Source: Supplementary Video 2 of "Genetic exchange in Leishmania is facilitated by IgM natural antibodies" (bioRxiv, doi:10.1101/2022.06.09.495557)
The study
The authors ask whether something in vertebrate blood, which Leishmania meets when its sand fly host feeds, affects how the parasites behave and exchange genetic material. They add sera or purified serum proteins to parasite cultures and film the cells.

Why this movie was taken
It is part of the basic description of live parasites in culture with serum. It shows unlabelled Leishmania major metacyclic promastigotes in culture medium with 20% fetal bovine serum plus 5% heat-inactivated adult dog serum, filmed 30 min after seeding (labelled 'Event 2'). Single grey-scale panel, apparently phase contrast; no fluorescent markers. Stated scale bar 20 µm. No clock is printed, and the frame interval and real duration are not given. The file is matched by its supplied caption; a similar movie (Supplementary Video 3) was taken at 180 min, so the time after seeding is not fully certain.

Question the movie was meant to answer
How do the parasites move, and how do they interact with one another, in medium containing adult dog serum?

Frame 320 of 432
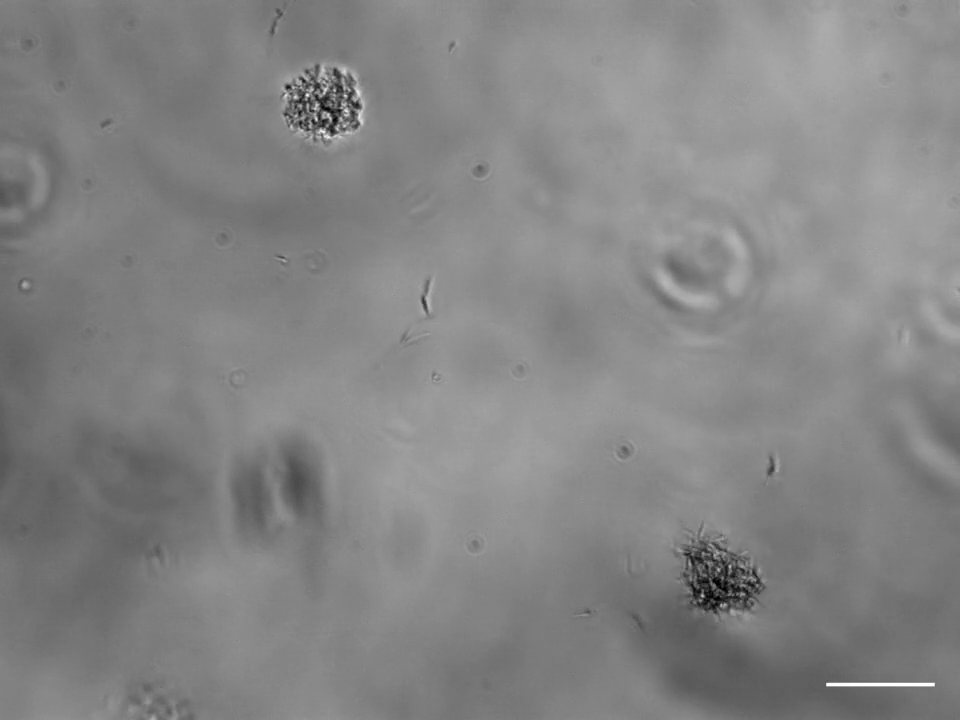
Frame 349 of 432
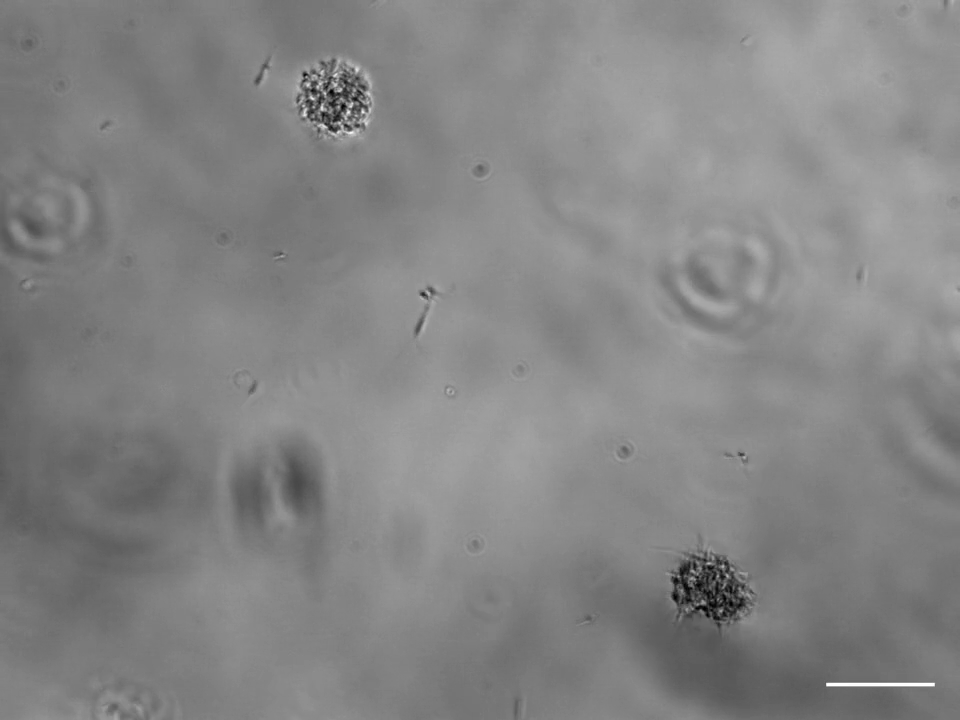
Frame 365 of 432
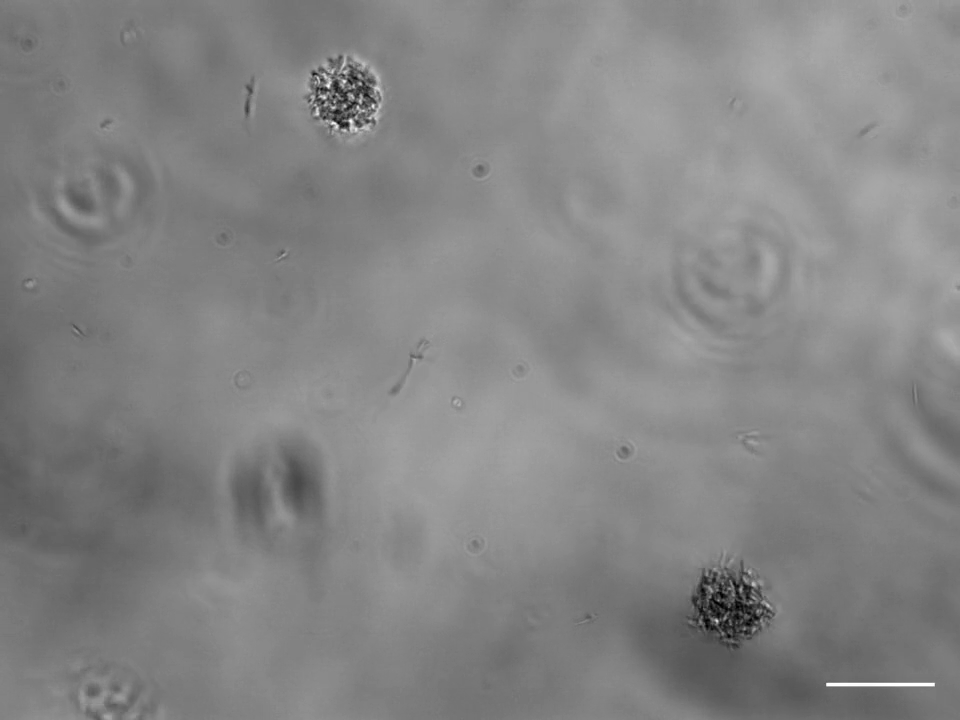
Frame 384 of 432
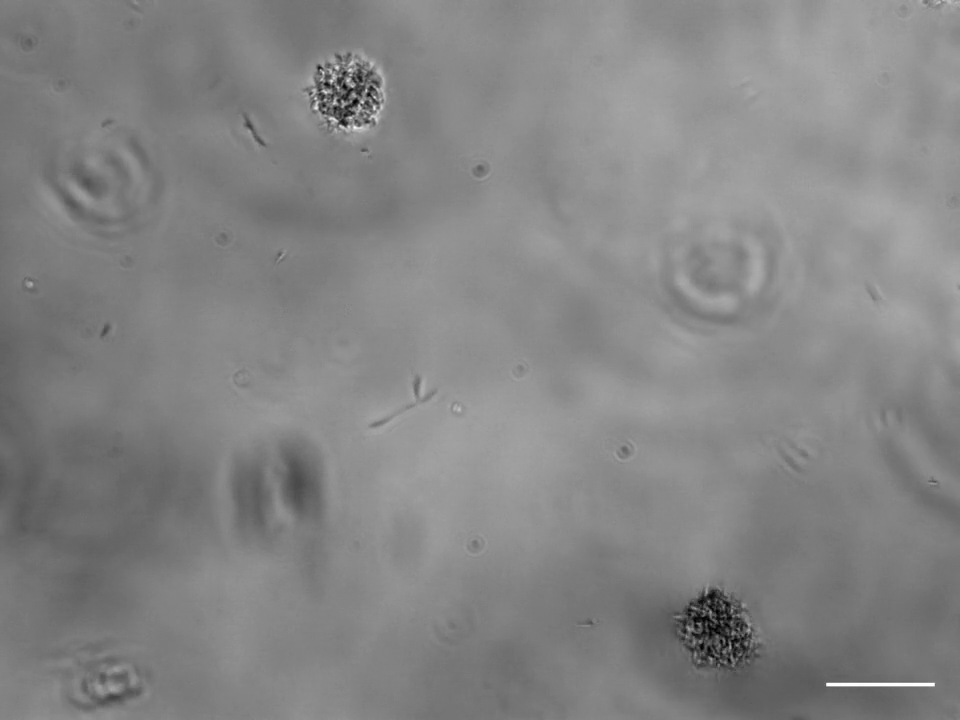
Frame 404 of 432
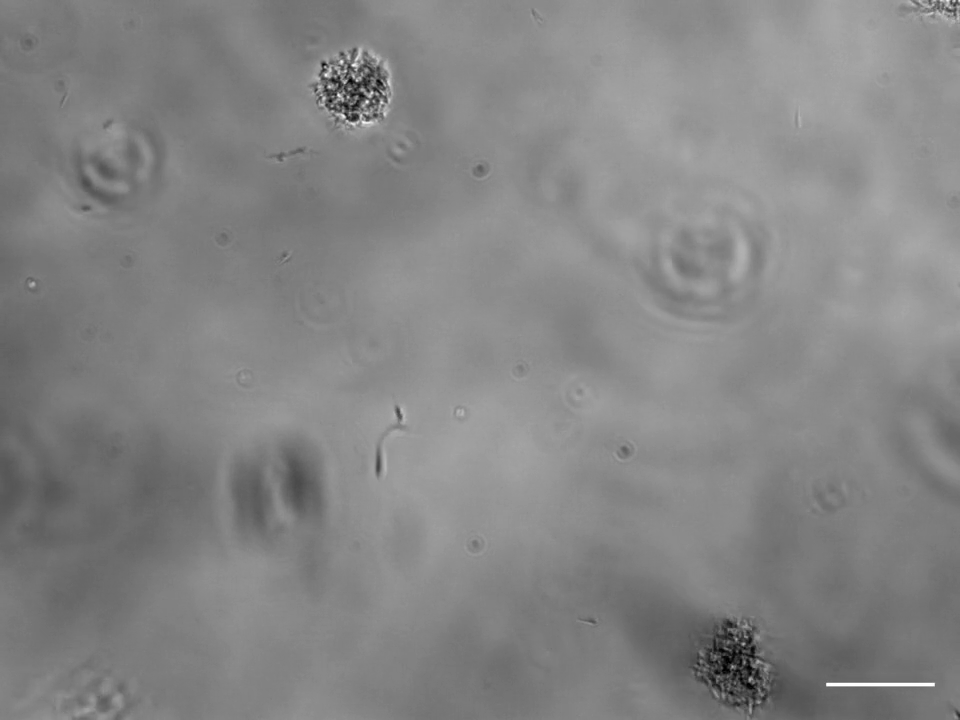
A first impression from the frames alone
A joined pair circles about a third of the way round the upper cluster at near-constant distance. Frames: the earlier notes treat this pair as passing or sliding by uncaptured. Across the contact sheets, what looks like one form goes from above-left of the cluster (320-333), down its left side (345-382), to below it (395-432). This sweeps roughly 130 degrees. Its centre stays about 14-20 µm (stated bar) from the cluster centre, and its long axis turns from upright to level, roughly tangential. Established: microswimmers can be hydrodynamically trapped and orbit round bodies. Inference: a cluster of beating flagella may stir fluid that carries or steers neighbours, or an unseen flagellar tether may hold the pair at a fixed radius. Either would be an interaction between free swimming and capture. A curved swimming path that happens to wrap the cluster is the simplest alternative.

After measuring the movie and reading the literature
Parasite pair skirts a clump without circling it
In one movie, one joined pair of Leishmania cells swims about a third of the way round one clump of parasites, but its distance from the clump changes by half, and a single pass cannot show whether the clump steers it.

This rests on one pair, one clump and one pass. The tests that could show a cause (tracer flow, depth, many passes, a known time base) cannot be run on this file.

The movement is real. One slender joined form, probably two promastigotes, passes from above-left of the upper clump, down its left side, to below it. It was found in 114 of 115 frames with no jump above 9 px, and sweeps 128 degrees. About the clump's mean position the sweep is 125 degrees, so clump drift does not produce it.

"Near-constant distance" does not hold. Separation goes from 92 to 71, 107 and 85 px, and the gap to the rim more than doubles. The path is roughly in, out, in. The pair moves along its own axis (median error 9.6 degrees), so it is swimming. A similar pair enters earlier along the top edge. If it is the same one the sweep is 183 degrees, but it goes undetected for twelve frames and changes focus.

Does the clump hold or guide it? A tether is unlikely: the radius is not fixed, no link is visible, and clump texture turns the other way by about 42 degrees. Guidance by flow is untested. Net turning toward the clump is 1.3 standard deviations of random turning (1.4-1.8 for the longer track).

Some measurements go against chance. Scrambling the pair's own turns gives the sweep without contact in only 1.2-4.8% of paths, or 0.45-4.0% within the radius band; for the longer track, 0.14-1.9% and 0.04-1.1%. Two isolated pairs beside virtual clumps rarely or never matched it: 10 of 21,094 and 0 of 11,248 placements, and none reached 183 degrees. Placements overlap, two tracks are few, and the event was chosen for looking striking, so these numbers cannot be read as significance.

No repeat was found in 0 of 3 other movies, but none tested it properly. Fig 1b and Supplementary Fig 2 show the clumps as stills; the passages and figures opened report no such paths. The nearest paper describes run-and-turn swimming of free metacyclic cells; a modelled promastigote at a wall collides or deflects.

A side result: cells are about as long in pixels here as in Video 6, where an equal bar means 50 um, not 20 um. Micrometres here may be about 2.5-fold too small (inference).

Verdict: an ordinary swimming path that skirts a clump is the best reading, about 70% likely; steering by flow, about 20%, is neither shown nor excluded.

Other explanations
1. Steering by clump-made flow, about 20%; untested. For: low scrambled-path and virtual-clump rates, near-tangential axis at frames 342-390. Against: large radial swing at gaps of 0.6-1.4 clump radii, turn bias within 2 SD. A model L. mexicana at a flat wall collides or deflects, with no stable boundary swimming; a flat inert wall is not a beating clump.
2. Unseen flagellar tether, about 4%. For: a thin flagellum could be missed. Against: radius not fixed, no link in 12 contrast-enhanced frames, clump texture turns -42 deg while the pair goes +128 deg (the correlation recovered a synthetic 20-deg shift, but real match quality fell to 0.62-0.98).
3. Bulk fluid swirl, about 4%. Against: travel along own axis. No tracer, so not excluded. Stage drift is rejected: fixed spots stay put.
4. Projection from different depths, about 2% as sole cause: both are roughly in focus after frame 310, but depth was not measured.
Identity switch within 318-432 is rejected by tracking; at frames 288-299 it is possible.

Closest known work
Nearest opened: PMC8238501 (passages): free metacyclic L. mexicana make straight runs broken by sharp turns. Same: run-and-turn swimming. Differs: single cells, 3D, no clumps, another species.
PMC6333917 (opened, passages): simulated L. mexicana at a flat wall; collision or deflection, no stable boundary swimming. Differs: model single cell, inert flat wall.
PMC10206458 (not opened, abstract): Paramecium scatters passively along pillars on contact.
PMC6739365 (not opened, abstract): micro-obstacles alter propagation of bacteria near a surface.
PMC5829160 (not opened, abstract): modelled bound orbits of two swimmers.
What is left as new: only the single filmed pass of a joined L. major pair round a serum-induced clump. Searches found no paper on pairs circling Leishmania clumps or rosettes.

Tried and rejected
First segmentation merged the pair into the clump and found nothing; replaced by seeded tracking checked by overlay. Automatic linking round clumps in Videos 1 and 2 gave large sweeps with identity and clump jumps, so unused. Rejected: identity switch in 318-432, clump drift, stage drift, co-rotation, near-constant radius. Inconclusive: turn bias, scrambled paths, virtual clumps.

